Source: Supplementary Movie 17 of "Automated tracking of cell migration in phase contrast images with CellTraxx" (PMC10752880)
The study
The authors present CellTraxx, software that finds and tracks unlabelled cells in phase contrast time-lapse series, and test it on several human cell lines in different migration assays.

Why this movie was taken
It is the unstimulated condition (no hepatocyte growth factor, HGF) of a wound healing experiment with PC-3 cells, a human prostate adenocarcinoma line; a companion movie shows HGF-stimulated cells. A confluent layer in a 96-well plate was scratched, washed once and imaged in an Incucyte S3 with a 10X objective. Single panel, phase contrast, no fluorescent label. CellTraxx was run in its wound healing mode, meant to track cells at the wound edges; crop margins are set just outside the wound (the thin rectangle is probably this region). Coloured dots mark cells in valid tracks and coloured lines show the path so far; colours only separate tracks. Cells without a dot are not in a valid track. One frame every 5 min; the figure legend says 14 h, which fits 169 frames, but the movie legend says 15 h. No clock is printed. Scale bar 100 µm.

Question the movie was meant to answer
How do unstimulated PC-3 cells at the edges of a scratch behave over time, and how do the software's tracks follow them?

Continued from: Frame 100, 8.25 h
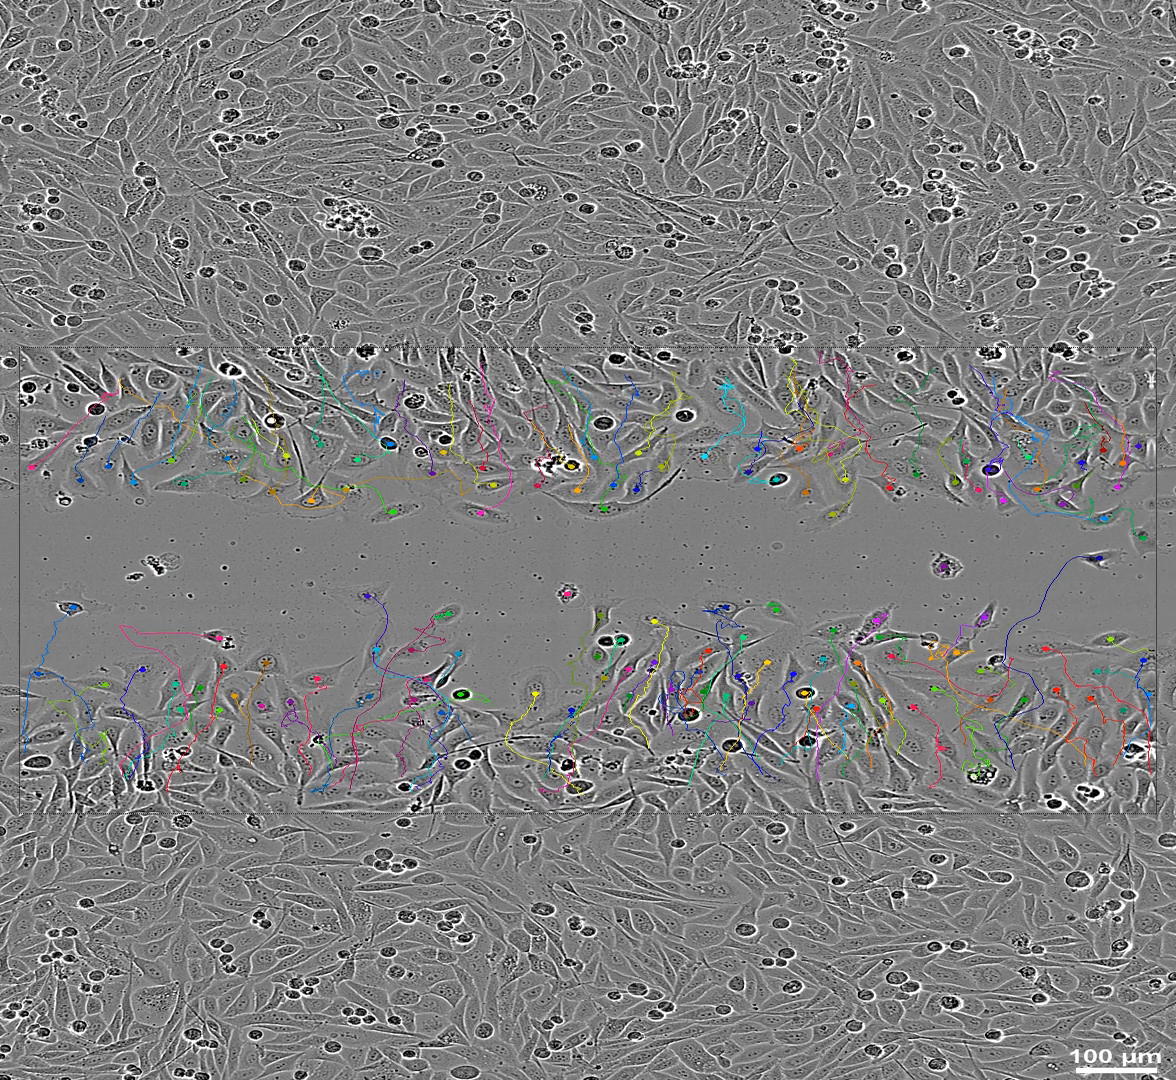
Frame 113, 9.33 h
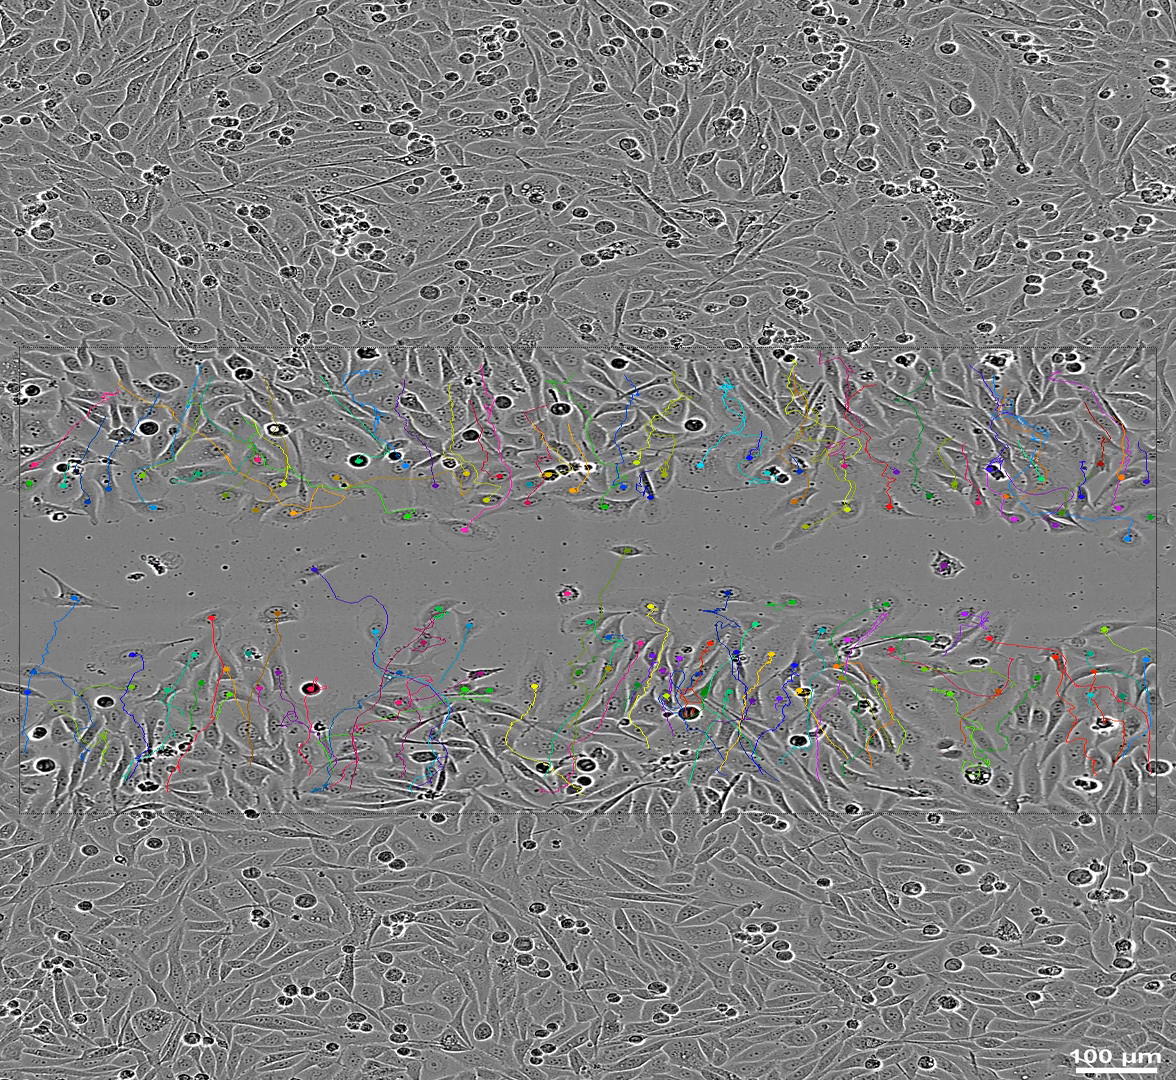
Border cells still send out fast individuals while division adds new ones, so the gap narrows unevenly. The compact pioneer runs along the gap rather than across it, covering about 50 µm in 20 min, then leaves the tracked region by 8.83 h. A lower-edge cell beside the recent dividing pair becomes the next pioneer: it elongates and crawls about 80 µm, nearing the opposite margin. The pair itself flattens, as expected after mitosis. Another lone cell crawls about 70 µm, largely along the gap.

By contrast, a breakaway cell stretches into a multipronged shape while its body barely advances. Competing protrusions probably pull in different directions, so it lacks a single dominant front.

A spread lower-edge cell is retracting at 9.00 h and round by 9.17 h, probably entering mitosis. Some earlier rounded cells now appear as paired or irregular bodies, making division likely, though blebbing remains possible where their outlines stay lumpy.

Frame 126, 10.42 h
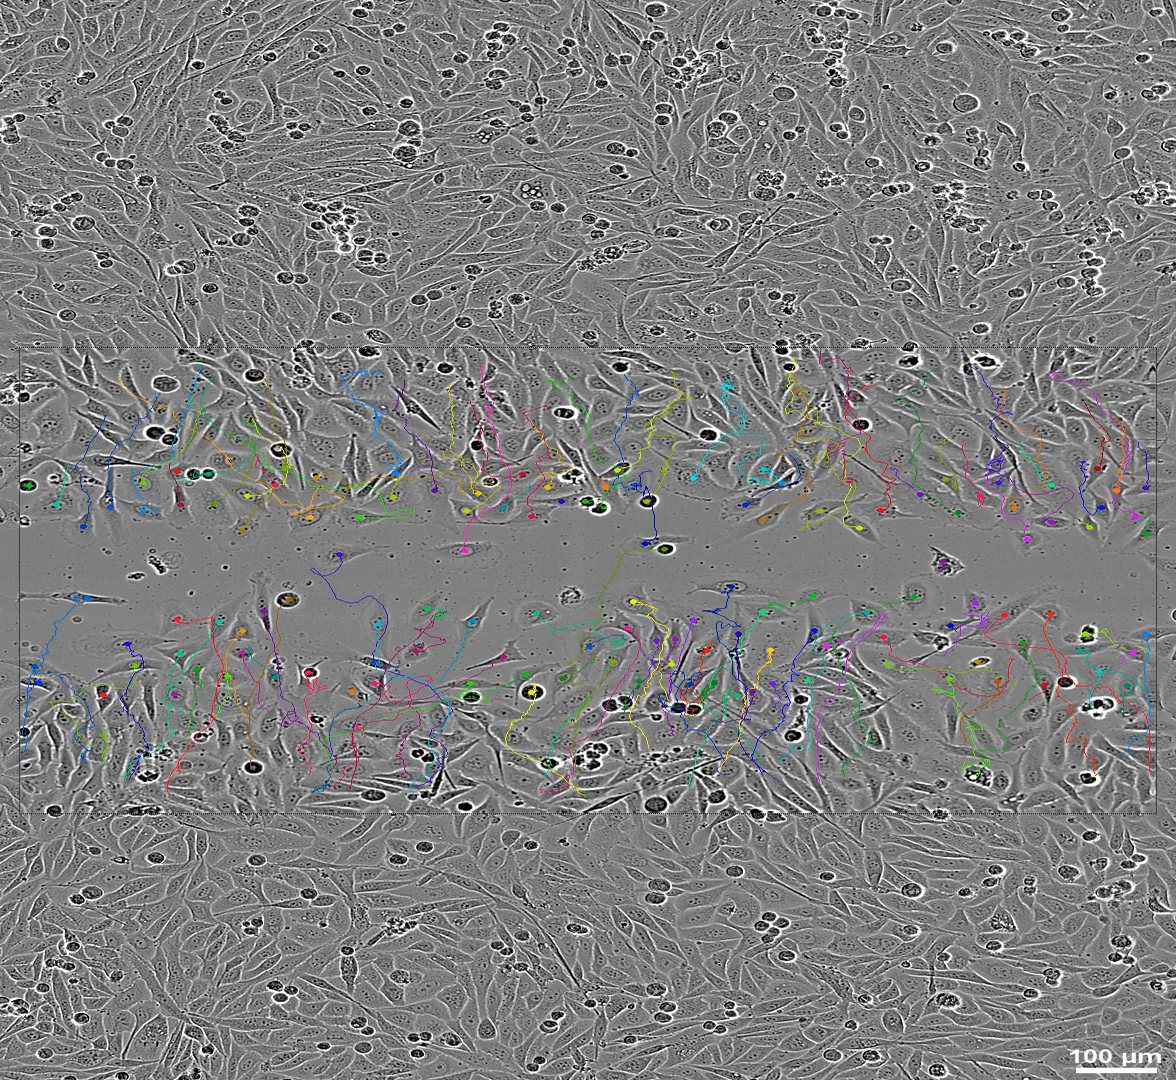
Cell division now interrupts several of the cells leading the advance, while migration makes what looks like the first near-contact across the wound. The pioneer nearing the upper margin turns to crawl roughly 40 µm along the gap, then loses its spindle shape and is round by 9.83 h, probably entering mitosis, when cells dismantle most adhesions. It stays single, but an upper-edge cell crawls roughly 55 µm into the gap and lies beside it by 10.42 h. This is a local bridge between individuals; the sheets remain apart.

An upper-edge cell is round by 9.67 h and a touching pair by 10.33 h. Another round cell farther along the upper side is a pair by 10.42 h, and one within the lower sheet divides by about 10.2 h. The lower-edge cell that had rounded up at 9.17 h is a pair by 9.83 h, so that rounding too was mitotic. A spread leader at the lower front also rounds up by about 10.0 h, with its outcome still open.

The multipronged breakaway settles into a spindle lying along the gap, its body hardly moving. It probably withdrew its gap-facing protrusion, and the remaining ends may still pull against each other.

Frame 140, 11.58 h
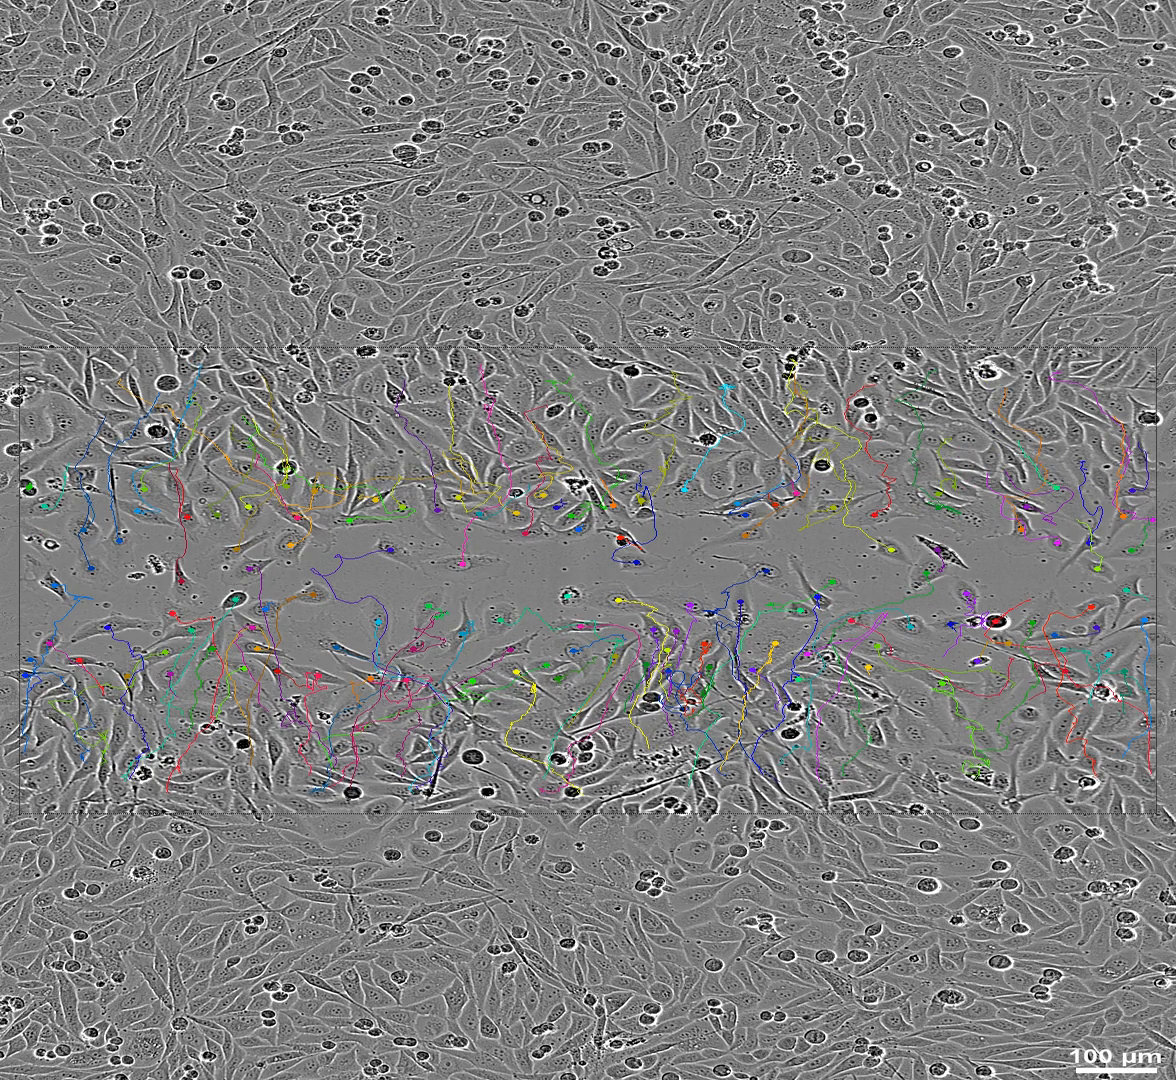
Division now releases new cells inside the gap while fresh migrants narrow it. The pioneer near the upper margin, rounded since 9.83 h, appears as a touching pair by 10.83 h, so its rounding was mitotic. The upper-edge neighbour beside it stays flat and separate, then crawls clear. The two remaining bodies, one stretching into a spindle and one still round at 11.58 h, are therefore very likely the daughters. The rounded lower-front leader is likewise paired by 10.92 h, and both its daughters then flatten and draw about 60 µm apart.

Near one end of the wound, two upper-edge cells crawl roughly 50 and 95 µm straight across, coming within about 50 µm of lower-edge cells. Elsewhere the gap stays open.

Another lower-edge cell stretches into a long spindle by 10.75 h, then its front retracts and it rounds up by 11.25 h, probably through adhesion release and cortical actomyosin contraction; mitotic entry is possible. An irregular refractile cell isolated in the gap elongates into a spindle, so it is probably viable rather than debris.

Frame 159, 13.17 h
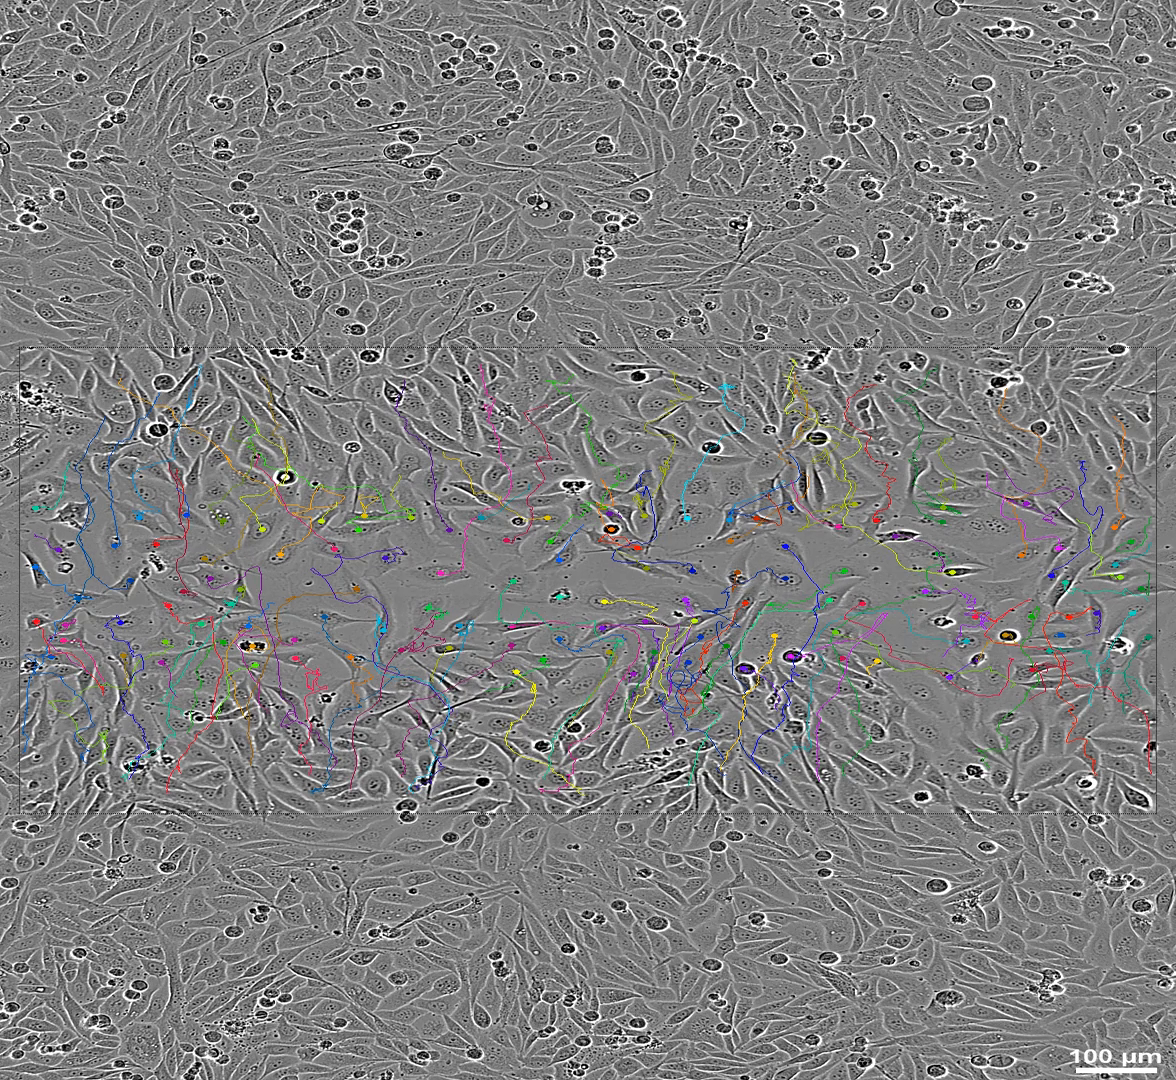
The wound is now being bridged cell by cell, by individual migration and by division. Toward both ends, cells from the two margins intermingle, leaving mainly narrow openings in the central stretch. A spindle-shaped lower-edge pioneer crawls about 75 µm across to near the upper cells, adding a bridge without a sheet-like advance.

Rounded cells keep resolving as divisions. At the lower front, a cell round by 11.75 h cleaves by 12.33-12.42 h, and its daughters spread in the bridged area. One upper-edge cell, round at 11.83 h, is a pair by 12.08 h, and at least one likely daughter is a spindle by 13.17 h. At the lower edge, a cell round by 12.67 h is a doublet by 13.17 h. A large rounded lower-edge cell persists to 12.33 h, then gives way to flattened cells by 12.92 h, probably also dividing. Two further lower-front cells newly round up, probably entering mitosis, while an upper-edge cell stays rounded throughout, possibly arrested or poorly attached.

The refractile spindle-shaped cell in the gap shortens and crawls roughly 55 µm, mostly along the gap, so it is motile but adds little to closure.

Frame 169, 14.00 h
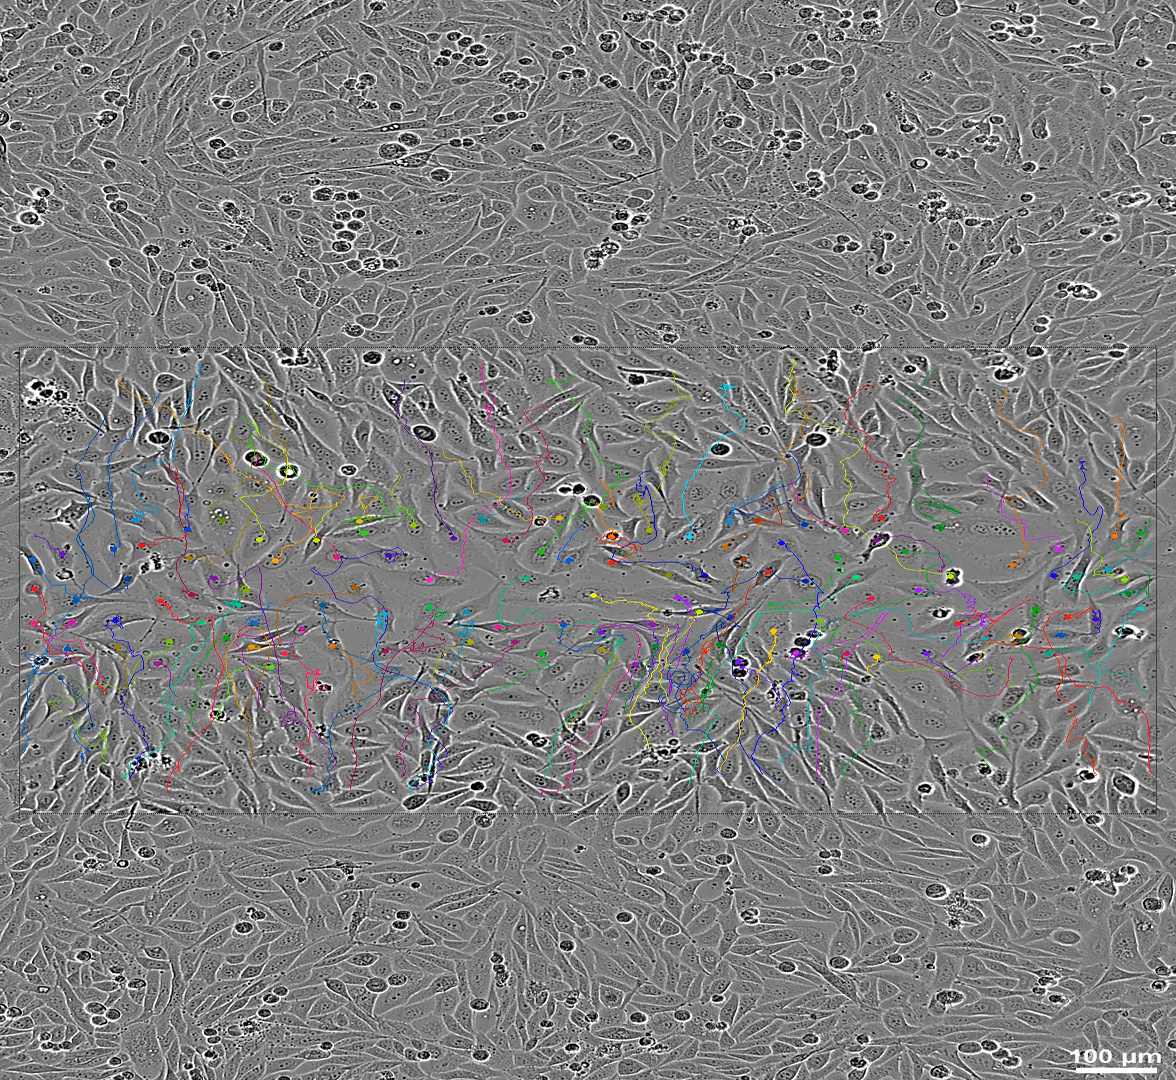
Division dominates this interval, and the wound is still incompletely closed at 14 h. The two lower-front cells that had rounded up both divide: one is a touching pair by 13.83 h, the other still single at 13.92 h and paired by 14.00 h. This confirms mitotic rounding at the front. A third rounded cell, nearer one end of the wound, becomes a pair by 13.67 h, and its daughters remain together and mostly rounded at 14.00 h, with only slight spreading. The earlier lower-edge doublet also gives way to flattened cells.

A spindle-shaped cell in the gap is round by 13.25 h and turns lumpy at 14.00 h, perhaps in cytokinesis, though blebbing is possible. Other upper-edge cells newly round up, while several already round stay single.

Migration adds little here: the refractile gap cell compacts and swings round, extending a narrow process, with only about 20 µm of net movement. Without added HGF, PC-3 cells have bridged the wound in places, but openings persist along its middle, consistent with weakly coordinated movement plus proliferation.

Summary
Scratching gives PC-3 border cells free space, and without added HGF they respond by crawling, spreading and dividing. The likely engine is actin-driven lamellipodia, integrin grip and myosin II pulling, none of it labelled here. At 0 h the strip is roughly 450 µm wide. By 1.75 h border cells have broad lamellipodia and some break away. Both margins advance throughout, narrowing the strip to roughly 285 µm at 5.08 h and 115 µm at 8.25 h, about 40 µm per hour on average. The front stays loose: leaders outrun it, turn along the gap or retreat, consistent with weak cell-cell coupling and contact repulsion. Division adds cells inside the wound, first clearly at 3.92 h, then often from 8 h onward, when rounded leaders become pairs. The first clear near-contact between cells of opposite margins appears at 10.42 h. By 14.00 h no continuous cell-free strip remains, only openings between sparse cells.

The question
The movie answers this largely. Unstimulated edge cells migrate inward from both margins as a ragged, loosely connected front, with breakaways, reversals and divisions. The tracks follow many individual cells over long paths, including cells moving sideways. They are less reliable where cells divide (one daughter inherits the track, or a new track starts), change shape abruptly or leave the region, and some marked objects are rounded or fragmented rather than migrating. Unmarked cells remain, and nothing here independently checks tracking accuracy.

Unstimulated need not mean that MET is silent: in other work PC-3 cells carry constitutively phosphorylated MET without added HGF, and a MET inhibitor slowed their wound migration (PMC3418572). In the HGF companion movie, open area divided by wound length falls from about 385 to 230 µm in 5 h, against 420 to 250 µm here. Early closure therefore looks similar, though single replicates cannot settle HGF's effect.

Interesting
First, by 14.00 h many cells near the midline look flatter and more widely spaced than those in the sheet. Spreading may therefore cover part of the wound. I am moderately sure; a nuclear and membrane label with area measurements, with and without a division blocker, would separate spreading, migration and proliferation.

Second, leaders often round and divide inside the gap, and their daughters resume differently: the pair born at 3.92 h barely travels for hours, whereas the progeny of the 6.00 h division spread and separate by 7.25 h. Rounding alone does not prove mitosis, since one upper-edge cell stayed round from 0.83 h to about 4.75 h and then flattened without visibly dividing. The divisions are well supported; the reason for the different pauses is unknown, perhaps adhesion recovery or local contacts. A cell-cycle reporter with labelled paxillin could test this.

Third, one isolated cell in the gap can be followed through the whole movie: rounded at 0 h, lumpy and vesicle-like from about 3.5 h, angular by 8-10 h, a spindle by 11 h, then crawling roughly 55 µm by 13.17 h. It was therefore viable, a slow recovery rather than death. I am fairly sure of its identity, but not of what the vesicle-like texture is; a caspase reporter plus a membrane-integrity dye would help.

